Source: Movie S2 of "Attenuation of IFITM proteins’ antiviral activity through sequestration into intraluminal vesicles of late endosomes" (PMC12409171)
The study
The authors ask how the drug cyclosporine A (CsA) affects IFITM proteins, membrane proteins that block the entry of many enveloped viruses, in cultured human cells. In untreated cells IFITM1 resides mainly at the plasma membrane.

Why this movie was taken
It follows IFITM1 in living cells exposed to CsA; a companion movie shows cells in the solvent DMSO as control. The cells are human A549 cells expressing IFITM1 with a FLAG tag at its extracellular C-terminus. They were chilled and incubated with a fluorescent (AF647) anti-FLAG antibody before imaging. Green is antibody-labelled IFITM1; blue is Hoechst, marking nuclei. CsA is at 25 µM, at 37°C. There is a single panel; each frame is a maximum projection of a confocal Z-stack (apparently 10 planes), taken about every 10 s. The printed clock (mm:ss) runs from 05:01 to 26:41; its zero point is not stated but is probably near CsA addition. Scale bar 10 µm.

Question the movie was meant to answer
Does the distribution of labelled IFITM1 change over time in the presence of CsA, and if so, how and when?

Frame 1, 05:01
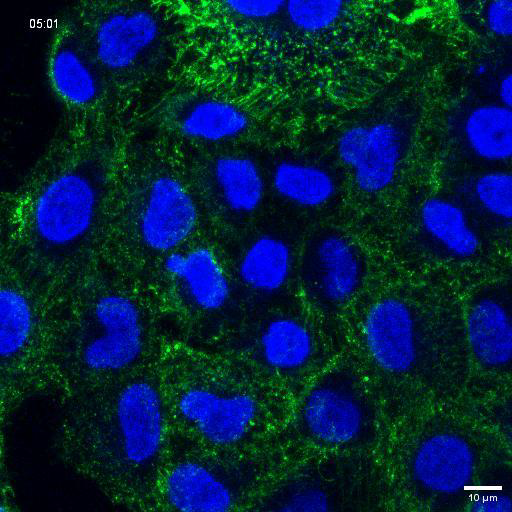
IFITM1 is a small, membrane-embedded antiviral protein that makes membranes resist fusion with incoming enveloped viruses, so where it sits decides which entry routes it can guard. In these A549 cells it resides mainly at the plasma membrane, with its FLAG-tagged C-terminus facing outward. Antibody applied to chilled cells, in which endocytosis is nearly halted, therefore tags mainly the surface pool. After warming, the experiment works like a pulse-chase: labelled IFITM1 appearing inside a cell should have come from the surface, while newly made protein remains largely unseen. The question is whether CsA, which binds cyclophilins, drives that pool inward.

At 05:01 the labelled IFITM1 is still spread widely over the cells, as fine puncta and short streaks that extend to the margins and along some cell borders. The streaks, densest on one strongly labelled cell, are probably microvilli, membrane folds or adhesion-rich edges. Labelling varies between neighbours, suggesting unequal expression or antibody access. The large round-nucleus cell at left has one dense patch about 5 µm from its nucleus, perhaps folded surface, but elsewhere no cluster dominates beside a nucleus, so a mostly surface distribution fits best. Some puncta could already be early endosomes, or surface patches cross-linked by the bivalent antibody; the Z-projection superimposes surface and interior, so this frame cannot separate them.

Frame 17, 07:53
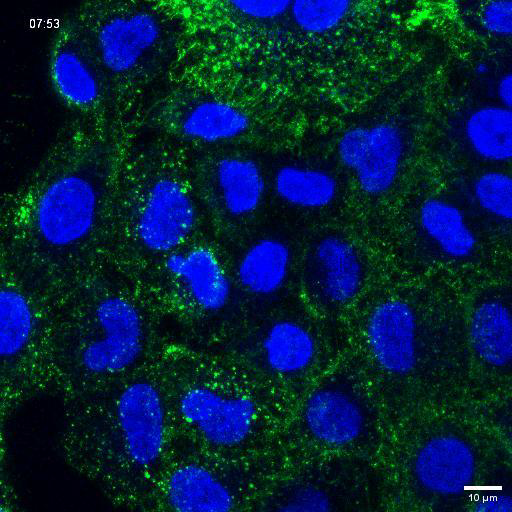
Labelled IFITM1 is gathering from a fine, spread-out pattern into discrete bright spots, most simply explained by endocytosis carrying the surface pool into early endosomes. The spots build up gradually, already visible around a few nuclei by about 06:00 and then becoming brighter and more numerous, while the fine label between them thins. This pace suits uptake: in other cells, vesicles form within about a minute and then fuse, concentrating cargo into fewer, brighter compartments. Many spots lie around or over nuclei, but in a projection those over a nucleus could sit on the membrane above it, so clustering at the surface is not excluded.

Cells respond unevenly. Several in the left and lower-centre monolayer become clearly spotted, whereas many on the right keep their fine label. The strongly labelled cell loses some streaks to dots but stays broadly covered. Warming and antibody cross-linking could also trigger uptake, but in the DMSO movie, over the same clock interval, IFITM1 stays in streaks and bright cell edges and the number of bright spots does not rise. Those triggers alone are therefore not enough, and CsA is probably driving the gathering.

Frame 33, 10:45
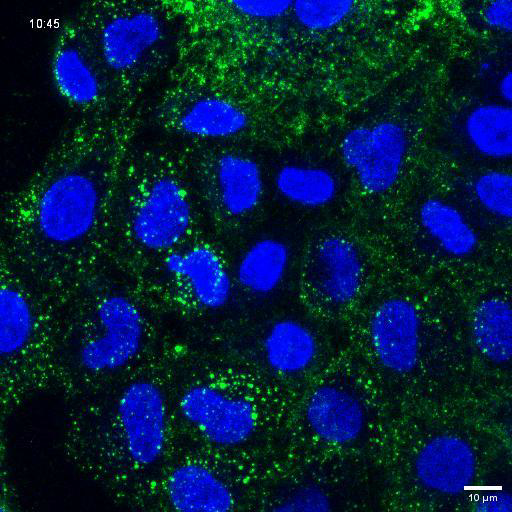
Endocytosed IFITM1 is probably now being sorted into larger endosomes that gather near the nuclei. In the left-centre cell, scattered puncta beside the nucleus give way to tight groups of larger, brighter spots from about 09:20 to 09:50, and the lower-centre cell builds an arc of similar spots around its nucleus. In other cells, early endosomes fuse with one another and dynein carries them along microtubules toward the cell centre. That would explain both changes, although single fusions and tracks are not resolved here.

Fine label and border streaks keep thinning, and the strongly labelled cell loses much of its streaked texture. Bleaching could dim the fine label but not brighten the spots, so redistribution fits better. Grouping beside nuclei makes clustering purely at the surface less likely. Several right-hand cells now show perinuclear spots too, so they were lagging rather than unresponsive. The change is gradual. In the DMSO movie at 10:45 the cells dim to a similar degree, yet keep their streaks and labelled edges and gain almost no perinuclear spots, which supports CsA rather than warming or bleaching as the cause.

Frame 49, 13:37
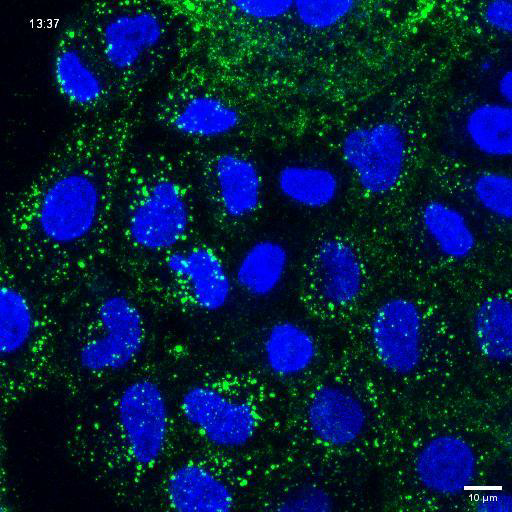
Labelled IFITM1 moves from the diffuse surface pool into what are probably endosomes at its fastest rate of the movie so far, because the slower cells are now catching up. The cell right of centre shows this best: at 10:45 it carries fine label and small puncta around its nucleus, larger spots appear below the nucleus from about 11:30, and by 13:37 they surround the nucleus, heaviest below it. Several right-hand cells also gain spots. In the lower-centre cell, the arc gathers into patches beside the nucleus, but its spots come no closer to the nucleus on average, so this looks like local bunching or fusion rather than further inward transport. Cells thus seem to follow the same gradual route with different delays, perhaps because surface load or uptake rate differs.

The strongly labelled cell has lost more streaks but keeps broad fine label, so its redistribution is incomplete. A few central cells remain almost unlabelled, probably because they express little IFITM1; their lack of spots argues against general uptake of free antibody. Antibody cross-linking may assist uptake, but it is equally present in the DMSO movie, where most label stays at the surface. The compartment's identity would need endosomal or lysosomal markers.

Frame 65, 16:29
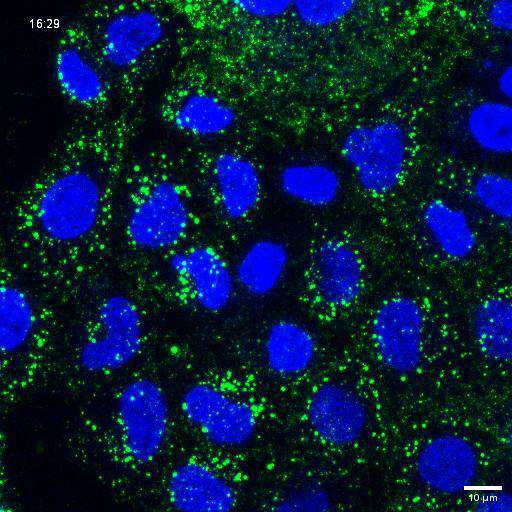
Net inward movement of labelled IFITM1 continues, but cells now differ in what limits it. In the early responders, the surface pool looks largely spent: the left-centre cell and its lower neighbour keep their perinuclear clusters with only modest reshuffling, and little fine label remains between the spots. Their endosomes are probably exchanging positions and occasionally fusing, rather than receiving much new cargo. The clusters stay to one side of the nucleus, as expected if dynein holds them near the microtubule-organising centre, though that centre is unlabelled here.

Later cells are still filling. The lobed-nucleus cell at upper right, already dotted with small spots at 13:37, gains brighter ones that trace its nuclear edge by 16:29, and the cell right of centre adds larger spots to its ring. The cell just below the strongly labelled one packs large spots into a crescent at one end of its nucleus, while that nucleus shortens slightly. The strongly labelled cell's fine label thins and becomes more punctate, but without a clear juxtanuclear cluster. No labelled pool visibly returns to the cell margins, so uptake appears to outpace recycling, though bleaching could hide a small returning fraction.

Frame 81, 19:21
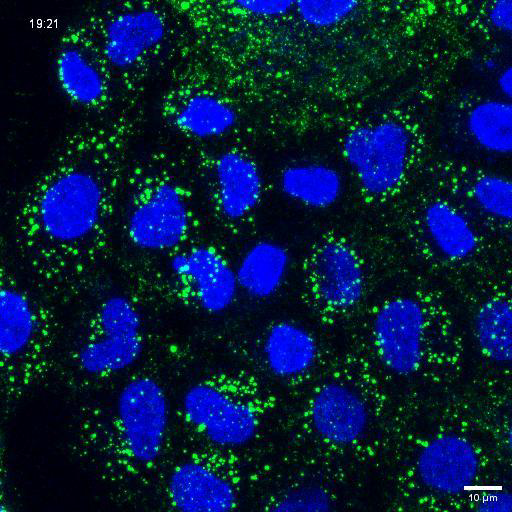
Labelled IFITM1 is now mostly consolidating within compartments it has already reached, probably endosomes maturing toward late endosomes, while the last of the surface pool drains slowly. In the cell to the right of centre with the elongated nucleus, a loose field of spots beside the nucleus grows brighter while the number of spots hardly changes, so each compartment is probably still gaining cargo. The lobed-nucleus cell's rim of spots becomes more distinct as spots draw closer to the nuclear edge, and streaks of label along the left-hand cell borders fade. Across the field the number of bright spots levels off while the spots keep enlarging, as expected if fusion and continued delivery now outweigh the appearance of new compartments.

The early clusters do not collapse into one mass: the lower-centre cell keeps a band of separate spots around one bright patch, and the band draws in slightly. Dynein-driven transport would explain this, and opposing kinesin or limited space may keep the spots apart; neither motor is visible here. The strongly labelled cell becomes more punctate but still keeps broad fine label.

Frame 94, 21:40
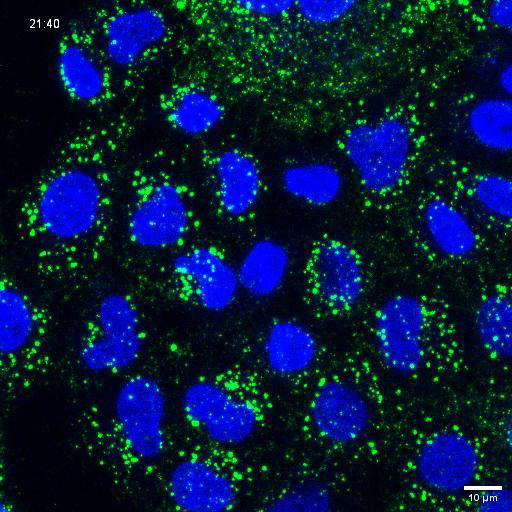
The labelled IFITM1 pool nears a plateau in most cells: most of it already sits in what are probably endosomes, and these now gain new cargo only slowly. The strongly labelled cell is the exception. It is in its main phase of redistribution, with fine label giving way to many separate puncta, so it lags the others rather than resisting. In the elongated-nucleus cell, right of centre, the loose field of spots brightens without moving closer to the nucleus. The lower-centre cell keeps its bright patch within the band, through fusion or simply close contact, which the projection cannot tell apart.

The cell just below the strongly labelled one abruptly pulls in. Between about 21:10 and 21:40 its nucleus slides roughly 2 µm toward its crescent of spots and loses its tapered end, while the faint sheet of label on the other side vanishes within about 10 s. A sudden loss of adhesion or release of tension on that side would explain this; neighbouring nuclei stay still. The large round-nucleus cell at left keeps its spots dispersed, so a tight juxtanuclear cluster is not an obligatory endpoint. No cell visibly rebuilds labelled margins, giving no sign of net recycling while CsA is present.

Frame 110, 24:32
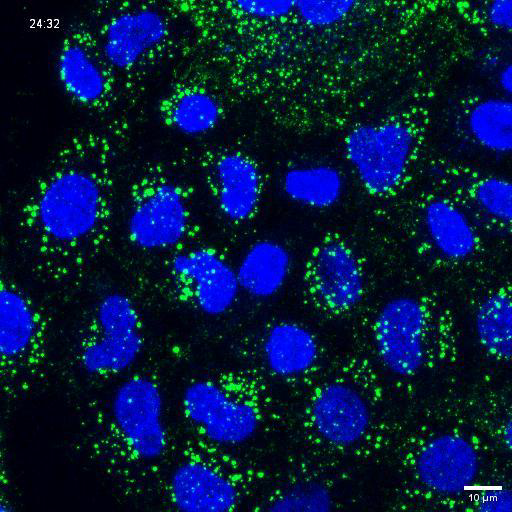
Labelled IFITM1 stays close to its internal plateau, and the compartments carrying it, probably endosomes, mainly change position. The lobed-nucleus cell at upper right shows a small local inward shift: spots lying loosely below its nucleus at 21:40 draw up against the nuclear edge from about 23:00 and line it by 24:32, consistent with dynein-driven transport outpacing outward movement there. In the elongated-nucleus cell, the broad field beside the nucleus instead separates into spots along the nucleus and a band farther out, so movement is not uniformly inward.

The lower-centre cell's band of spots draws in around its bright patch, which becomes a short chain of touching spots rather than dispersing. That chain suggests the patch is at least partly several endosomes in close contact rather than one fused compartment. The left-centre cell keeps larger spots packed above its nucleus, where fusion remains possible.

The strongly labelled cell's puncta stand out more clearly and its fine label keeps falling, though some persists, perhaps because its larger surface load takes longer to internalise. The shortened nucleus below it does not stretch back, so the cell's retraction was not a passing recoil. Cell margins still show no visible return of label.

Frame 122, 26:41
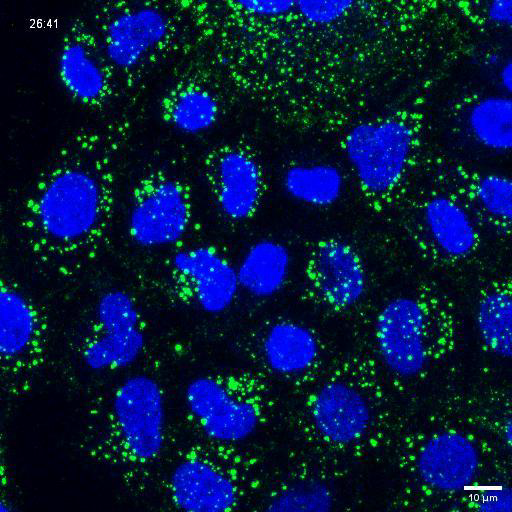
Labelled IFITM1 ends the movie close to a dynamic internal steady state: what are probably endosomes keep trading places, and in most cells they show little net shift inward or outward. In the lobed-nucleus cell, some spots that lined the lower nuclear edge at 24:32 sit just below it again by 26:41, so the inward shift I described there was probably reversible jostling. The lower-centre cell's chain of touching spots packs into a compact patch by about 25:15 and largely keeps it, as expected if these compartments repeatedly touch, with occasional fusion possible. Bright spots across the field become slightly fewer, which would fit slow fusion.

The strongly labelled cell now shows mostly separate puncta and little streaked texture, so its slower redistribution is nearing the same state, though bleaching may add to the loss of fine label.

Overall, the antibody-tagged surface pool moved into mostly perinuclear compartments, gradually and at cell-specific rates, without visible return to the margins. In the DMSO movie, by the same clock time, streaks and labelled edges persist and only some cells gain scattered spots over their nuclei. CsA therefore probably turns slow basal uptake into near-complete redistribution.

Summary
IFITM1 protects membranes from fusion with viruses, so its location determines which entry routes it can guard. Antibody applied to chilled cells tagged mainly the surface pool, making the movie a pulse-chase of that pool. At 05:01 the label is fine and widespread, with streaks on the strongly labelled cell and along some borders. Spots appear around a few nuclei by about 06:00 and are prominent in early responders by 10:45, most simply through endocytosis into early endosomes. Redistribution is fastest at about 11:00 to 13:00, as slower cells follow, and larger perinuclear spots replace fine label in most cells by about 20:00 to 22:00. Endosome fusion and dynein-driven transport probably explain this, though neither is resolved. Most cells then stay near a plateau, their compartments mainly shifting position. The strongly labelled cell lags, changing most after about 16:30 and becoming mostly punctate only by 26:41. No label visibly returns to the margins, although bleaching could hide slight recycling.

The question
Yes, the distribution changes: with CsA present, labelled IFITM1 moves gradually from a fine, mostly surface-like pattern to discrete, mainly perinuclear spots. Comparing 05:01 with 10:45 shows the onset, 16:29 shows later cells catching up, and 21:40 to 26:41 shows near-completion in most cells. The DMSO movie, labelled the same way and covering the same clock times, keeps its streaks and labelled edges. Bright spots overlying nuclei rise from about 0.3 to 7 per nucleus with CsA but only from about 1 to 2 with DMSO, while total label falls by roughly 30% in both. Warming, antibody cross-linking and bleaching therefore do not explain the change by themselves, and CsA is the likely cause; DMSO cells nevertheless show some slow uptake. Each condition is one field, the fields already differ at 05:01, and earlier events are unseen. The projections lack membrane and compartment markers, so internalisation into endosomes is inferred. Earlier fixed-cell work also found CsA moving IFITM1 off the plasma membrane, then placed near the Golgi [PMC10296495]; a later paper favours the interior of late endosomes [PMC13098200].

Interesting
1. Cells redistribute IFITM1 asynchronously: most are halfway by about 09:30 to 15:00, but the most strongly labelled cell only by about 22:30. High surface load may saturate uptake. The delay is clear; the cause is uncertain, since this is one cell. Plotting surface-label half-time against starting label in many cells, with CsA and DMSO, would test it.

2. IFITM1 compartments settle differently: packed beside the nucleus in the lower-centre cell, but spread around it in the large round-nucleus cell at left, where they drift inward only slightly. Motor balance or compartment maturity may differ. I am fairly sure of the pattern, not the reason. EEA1, LAMP1 and microtubule markers, plus dynein inhibition, would help.

3. The nucleus just below the strongly labelled cell shortens from about 17 to 12 µm and rounds up. Much of this comes in one abrupt step at about 21:10 to 21:40, when it slides about 2 µm toward its crescent of IFITM1 spots and the faint label on the opposite side vanishes. Loss of adhesion or released tension would fit. The change is clear, its link to CsA speculative. Actin labelling and three-dimensional nuclear measurements, with and without CsA, would test it.

